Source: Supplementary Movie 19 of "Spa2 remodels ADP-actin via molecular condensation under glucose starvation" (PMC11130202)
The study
The authors study Spa2, a scaffold protein of the budding yeast polarisome, and ask whether and how it acts on actin in different nucleotide states (ATP, ADP-Pi, ADP), in cells short of energy and with purified proteins.

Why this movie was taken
It is the ADP-Pi test in a set of purified-protein assays that use actin in different nucleotide states. There are no cells. 3 µM actin monomer (purified from rabbit muscle; 10% Oregon Green 488-labelled, 0.5% biotin-labelled for attachment to the coverslip) polymerises in buffer with added potassium phosphate, filmed by TIRF microscopy, which shows only what is close to the glass. Grey signal is labelled actin; Spa2 is not described as labelled here. Left panel: ADP-Pi-actin alone. Right panel: the same with 5 µM Spa2(1-535), the N-terminal part of Spa2 (label "+Spa2-535"). Clock in min:s, 04:30 to 58:30, one frame every 90 s. The scale bar is listed as 2 µm, but a related figure gives 5 µm, so its value is uncertain.

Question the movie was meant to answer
Does Spa2(1-535) affect the assembly or arrangement of actin filaments formed from ADP-Pi-actin?

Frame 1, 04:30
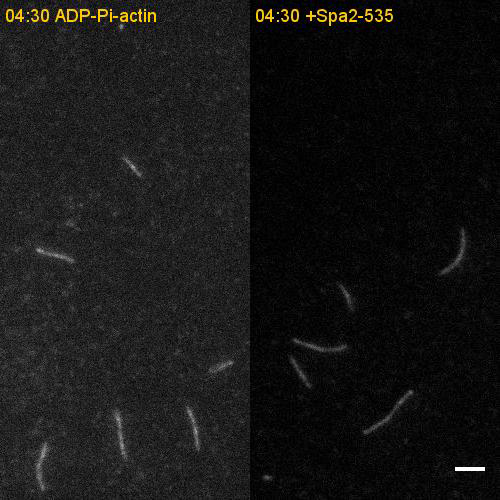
Purified actin monomers are assembling here into filaments with no cell around them. Assembly normally begins slowly, because a nucleus of about three subunits is unstable. Once a nucleus forms, monomers add quickly, mainly at the barbed end. The background does not say whether the monomers carry ATP or ADP. Either way, excess phosphate in the buffer should occupy the release site in the filament, so the subunits stay ADP-Pi-like. In that state the barbed end loses subunits far more slowly than in ADP-actin, about 0.2 against 6 per second (PMC3181223). The sparse biotin tethers the filaments near the glass.

The experiment asks whether Spa2(1-535) changes how many filaments form, how fast they grow, or whether they gather into bundles, since a scaffold that binds filament sides at more than one point could crosslink them.

At 04:30 both reactions have passed nucleation and are in early elongation. Actin alone shows about six short, separate filaments, and the Spa2 reaction shows about five. The latter are somewhat longer on average, some about twice the scale bar, and gently curved, but with so few filaments this could reflect chance or a slightly earlier start. The filaments look uniformly thin and none run side by side, so Spa2(1-535) has not visibly bundled actin yet. Filaments may still be too sparse to meet.

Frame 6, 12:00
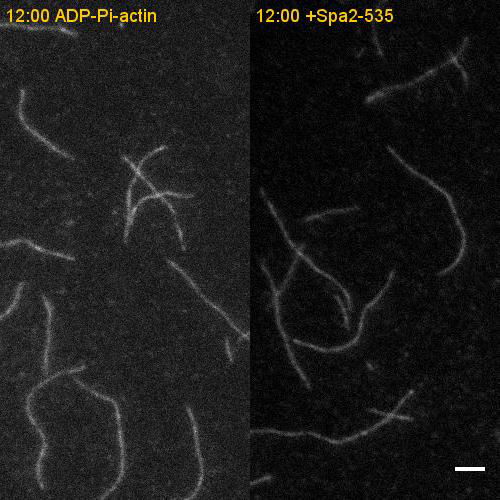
ADP-Pi-actin is elongating steadily in both reactions while new filaments keep appearing, so the monomer pool still supports growth. Most filaments extend from one end while the other stays nearly fixed, as expected of a fast barbed end and a slow pointed end. Trackable tips advance about 0.55 scale bar per minute with or without Spa2(1-535), which argues against a strong effect on elongation and favours chance or an earlier start for the longer Spa2 filaments at 04:30. One short filament in actin alone barely lengthens after 06:00, so its barbed end is probably blocked, perhaps by the surface.

Filaments have crossed in both reactions since about 07:30, giving Spa2 its first chances to crosslink. One newly arrived Spa2-reaction filament swings across to touch a neighbour, and a short one lies beside an older filament's end. Actin alone also shows crossings and closely converging ends, however, so these contacts could be chance overlap between loosely tethered filaments. Sustained bundling is not yet evident.

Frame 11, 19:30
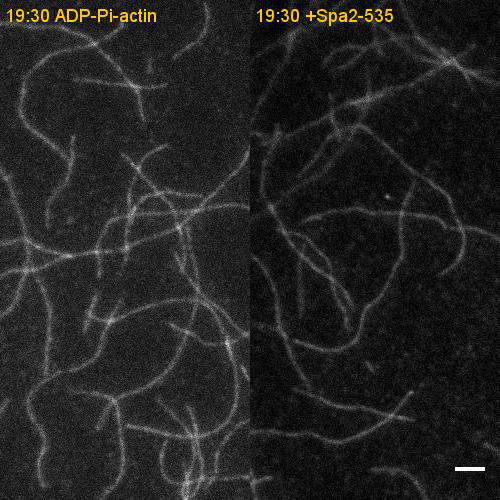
ADP-Pi-actin keeps elongating in both reactions, and separate filaments are now becoming a crossing mesh. With Spa2(1-535), trackable tips still advance steadily at roughly 0.4 to 0.5 scale bar per minute, so the monomer pool is not yet limiting. Some gains are far too fast for subunit addition. In actin alone, a tip that had seemed stalled since 13:30 continues by 18:00 into an arc nearly ten scale bars long. Growth hidden above the TIRF layer would have supplied only two or three bars in that time, so a separately grown filament probably landed and joined it end to end, or settled across its tip.

The first candidates for Spa2-dependent association appear. Several filaments converge on a bright hub that persists from 15:00, and the short filament beside an older one lengthens along it, enclosing a narrow gap. Tight side-by-side bundling is not established, though: the filament that touched its neighbour at 12:00 swings away again, so that contact was not locked. Actin alone also develops dense crossings and near-parallel stretches. Any crosslinking is therefore weak or local so far.

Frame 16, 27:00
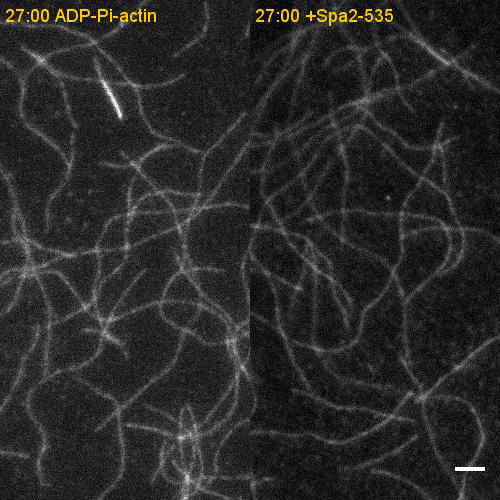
ADP-Pi-actin keeps elongating in both reactions, and the Spa2(1-535) reaction, sparse in its centre at 19:30, has filled into a mesh. In actin alone, a new tip emerging from the tangle advances steadily at about half a scale bar per minute, so monomer remains plentiful there. Many filaments with Spa2(1-535) appear at nearly full length, so settling into the TIRF layer probably contributes alongside growth.

With Spa2(1-535), the hub's spread arms draw into a brighter line by 25:30, consistent with filaments aligning side by side, although some arms may simply have lifted off the glass. Elsewhere, several filaments meet at a second node from about 24:00. It shifts position yet stays joined, hinting at weak crosslinking or entanglement. Most filaments remain thin and separate.

The brightest structure, however, is a straight segment in actin alone, absent at 25:30. It is three to four times as bright as its neighbours but no wider, and one end already continues as an ordinary thin filament. It is probably a landed filament with a heavily labelled stretch or a very tight small bundle, so brightness alone cannot demonstrate Spa2 bundling.

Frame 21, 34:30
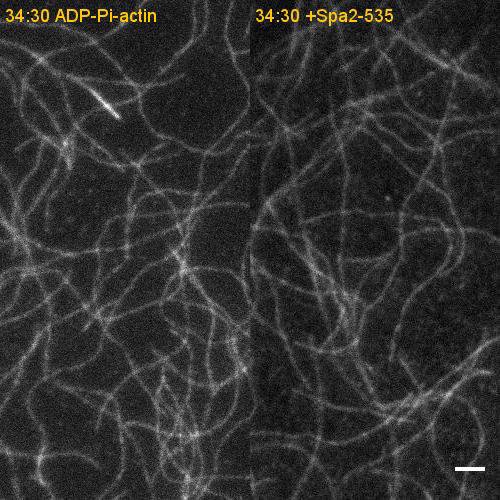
Spa2(1-535) filaments are gathering into loose, multi-filament tracts, the strongest hint so far of side-by-side association. The second node has not held as a fixed junction. One filament leading into it disappears from view after 27:00, and from 28:30 others align beside its outer arm, forming a brighter, frayed tract that persists to 34:30. A second group draws together near the middle, but stays fuzzy. Weak, reversible crosslinking could explain this, as could crowding. The hub line that tightened at 25:30 has dimmed and spread, so its filaments did not lock together.

Actin alone also becomes a denser mesh with knots, and by 34:30 several of its filaments draw into a bright stretch near the middle, almost twice as bright as a single filament. Alignment of this kind therefore needs no Spa2. Trackable tips still advance about half a scale bar per minute in both reactions, so monomer remains available.

The bright segment in actin alone pivots around one end and bends by 30:00, with its thin continuation still trailing from the other. It may therefore be a flexible, bright filament segment or a small bundle, rather than a rigid rod.

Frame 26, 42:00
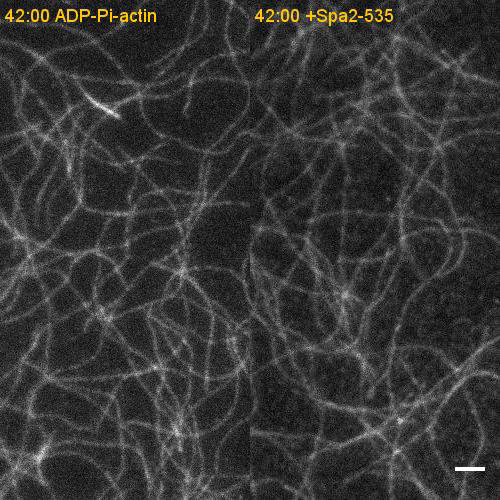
Spa2(1-535) filaments keep rearranging within a crowded mesh rather than locking into bundles. The loose middle group spreads apart around 37:30, then converges by 40:30 on a bright node with radiating arms, still present at 42:00. That suits weak, reversible crosslinking, but several filaments simply crossing at one place would look similar. The hub line tightens again at 39:00 to 40:30 and spreads by 42:00. The frayed tract resolves partly into separate strands, with a bright spot where they meet from 39:00.

Actin alone builds comparable structures. Its aligned stretch peaks near 36:00 at over twice single-filament brightness, compact knots brighten, and a new angular three-way junction holds from about 39:00. Crowding, surface tethers and entanglement can therefore bring ADP-Pi filaments together without Spa2.

One difference does develop: a mottled actin haze has built up between the Spa2 filaments, by about half the brightness of one filament, while filament-free patches in actin alone barely change. Short or out-of-focus filaments, or actin held at the glass by Spa2, could produce it.

Both meshes still gain filaments. In actin alone, a curved end enters an open area late in the interval, though growth and settling are hard to separate there.

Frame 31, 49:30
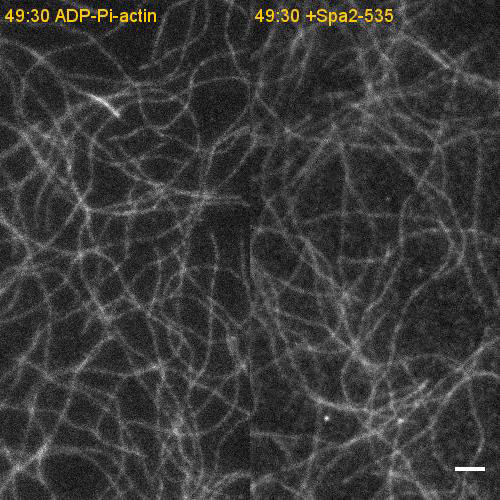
ADP-Pi-actin is still elongating at 49:30, while contacts in both meshes turn over around a few that hold. In actin alone, the curved end noted at 42:00 can be followed across the open area, advancing about 0.4 scale bar per minute. This favours genuine growth over settling there and means monomer is not yet exhausted.

With Spa2(1-535), the central node dims a little but remains, and its filaments also run down to a lower, brighter junction beside the frayed tract, which then splays into distinct strands. The main change is a filament flanking that tract: it doubles in brightness by 43:30 and stays so to 49:30, as if a second filament lay along it. The hub line also tightens again from 43:30. It has aligned and loosened several times since 25:30, so it is a recurring alignment beside a held hub rather than a new bundle. These are the best candidates for side-by-side association, but a shared tether could hold them too.

Actin alone behaves similarly: two filaments align into a bright stretch beside the three-way junction at 45:00 and part by 46:30, while two knots loosen. The junction itself persists and gains arms. Any Spa2 effect on ADP-Pi-filament arrangement remains small here.

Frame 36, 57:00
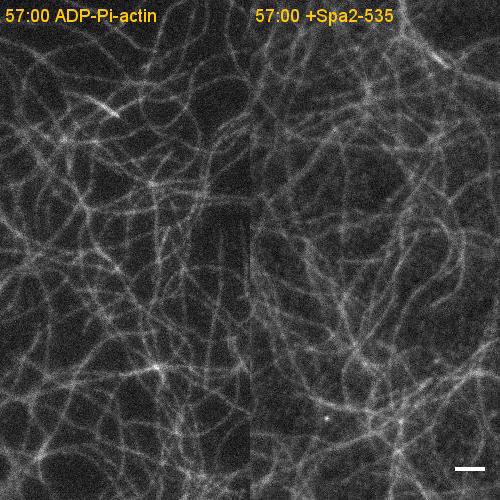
ADP-Pi-actin keeps growing in the Spa2(1-535) reaction while contacts in both crowded meshes turn over, with little sign of widespread bundling. The free tip of a hooked filament there can be followed from 54:00 to 57:00 and advances at roughly the early rate of 0.4 to 0.5 scale bar per minute. In actin alone the summed signal has been flat since 45:00, but its filaments also dim, so this does not show that assembly has stopped.

With Spa2(1-535), neighbouring filaments draw into one straight, brighter line by 54:00, then splay into separate strands by 57:00. The upper node loosens at 52:30 and partly regathers, while the frayed tract stays open and a junction below it brightens. Weak, reversible crosslinking could do this, but so could thermal motion of entangled, tethered filaments.

The doubled filament flanking the tract has now held for over 13 minutes. The hub line breaks up at 52:30 and realigns at 54:00, so its filaments are not locked together.

Actin alone again matches this: its three-way junction holds, a thick stretch below that junction stays at about twice single-filament brightness from 51:00, and an existing crossing becomes a bright node from 55:30. Any Spa2 effect on ADP-Pi-filament arrangement still looks small.

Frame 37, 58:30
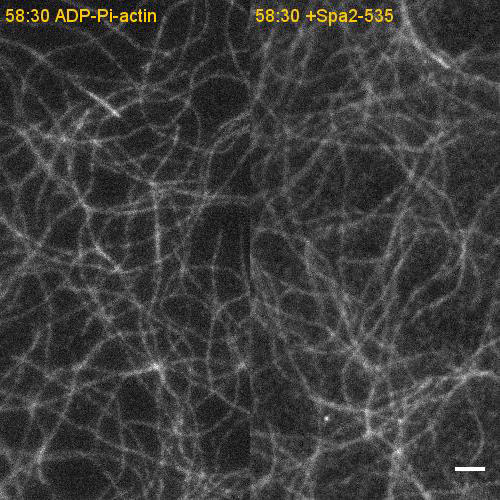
ADP-Pi-actin is still elongating beside Spa2(1-535) as the movie ends. The free tip of the hooked filament extends along its own course by about 0.8 scale bar in 90 s, its third successive advance since 54:00. That is close to the early rate, so growth is a better explanation than settling, and monomer is probably not exhausted there.

Contacts keep turning over: the upper node disperses, and the loop behind the hooked filament opens. The hub line now bends as one smooth curve, consistent with filaments lying together, but it has loosened before. The doubled filament flanking the tract still holds. In actin alone, the three-way junction and lower bright node hold, and a long straight strand brightens near the middle.

The haze between the Spa2 filaments has grown by nearly the brightness of one filament since 04:30, and its specks partly keep their places between frames. Some of it is therefore probably actin held near the glass, although Spa2's part in that is untested.

Within this single field per condition, Spa2(1-535) neither blocks ADP-Pi-actin assembly nor clearly bundles it. Weak, reversible side-binding remains possible, since Spa2 itself is not seen.

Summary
Purified actin nucleates and elongates into filaments, mainly from one end, while biotin tethers hold them near the glass. Added phosphate should keep subunits ADP-Pi-like. At 04:30 each reaction has five or six short, separate filaments. Trackable tips then advance about 0.55 scale bar per minute with or without Spa2(1-535), and filaments cross from about 07:30. By 27:00 both fields hold meshes, built by growth and probably by filaments settling into the TIRF layer or joining end to end.

From then on, many contacts turn over while a few hold. With Spa2(1-535), a loose tract gathers by 34:30 and later splays, a hub line tightens and loosens repeatedly from 25:30, and one filament beside the tract doubles in brightness by 43:30 and stays so. Actin alone also forms lasting knots, an aligned stretch at 34:30 to 45:00, and a three-way junction from about 39:00 to the end. A few tips still advance late (to about 49:30 in actin alone, 58:30 with Spa2).

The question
In this field, Spa2(1-535) has no clear effect on assembly or bundling of ADP-Pi-actin. Filament length rises alike in both panels, tip rates match, and the share of filament length brighter than twice a single filament ends at about 3% with Spa2 and 5% without. Late in the movie both meshes also keep their pattern equally well from frame to frame. The same test can find bundling: in this study's ADP-actin movie (Supplementary Movie 16), 5 µM Spa2(1-535) gives a dense field by 03:00 and thick bundles by 25:30, with about 30% of filament length above that threshold at 49:30. The effect therefore appears to depend on nucleotide state, as far as single fields allow. The tract at 34:30 is the most suggestive frame here, but it splays by 49:30. Weak, reversible crosslinking or a modest nucleation effect cannot be excluded, and unlabelled Spa2 leaves binding untested.

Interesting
First, growth is slow. About 0.55 bar per minute is roughly 7 subunits per second if the bar is 2 µm, or 17 if 5 µm, against about 30 expected for 3 µM ATP-actin. In the study's 0.5 µM ATP-actin movie, two filaments grow about 0.3 bar per minute, roughly three times faster per µM if the bars match. The monomers may therefore carry ADP, with phosphate binding after assembly. Confidence is low to moderate; confirm scale and monomer nucleotide, then vary phosphate.

Second, a mottled actin haze builds between the Spa2 filaments throughout, reaching nearly one filament's brightness, but hardly in actin alone. It could be short filaments, filaments just above the TIRF layer, or actin held by Spa2 at the glass. The rise is clear, the cause a guess; repeat with labelled Spa2 and check focus and illumination.

Third, some contacts persist for 15 minutes or more in both reactions: the junction in actin alone and the doubled filament with Spa2. Shared surface tethers, or streptavidin bridging biotin-actin, could hold them. The group's earlier TIRF assay used streptavidin and methylcellulose (PMC6838200), and crowding by methylcellulose could also favour alignment if it was present here. Omitting each, with and without Spa2 and in replicate fields, would separate these causes.

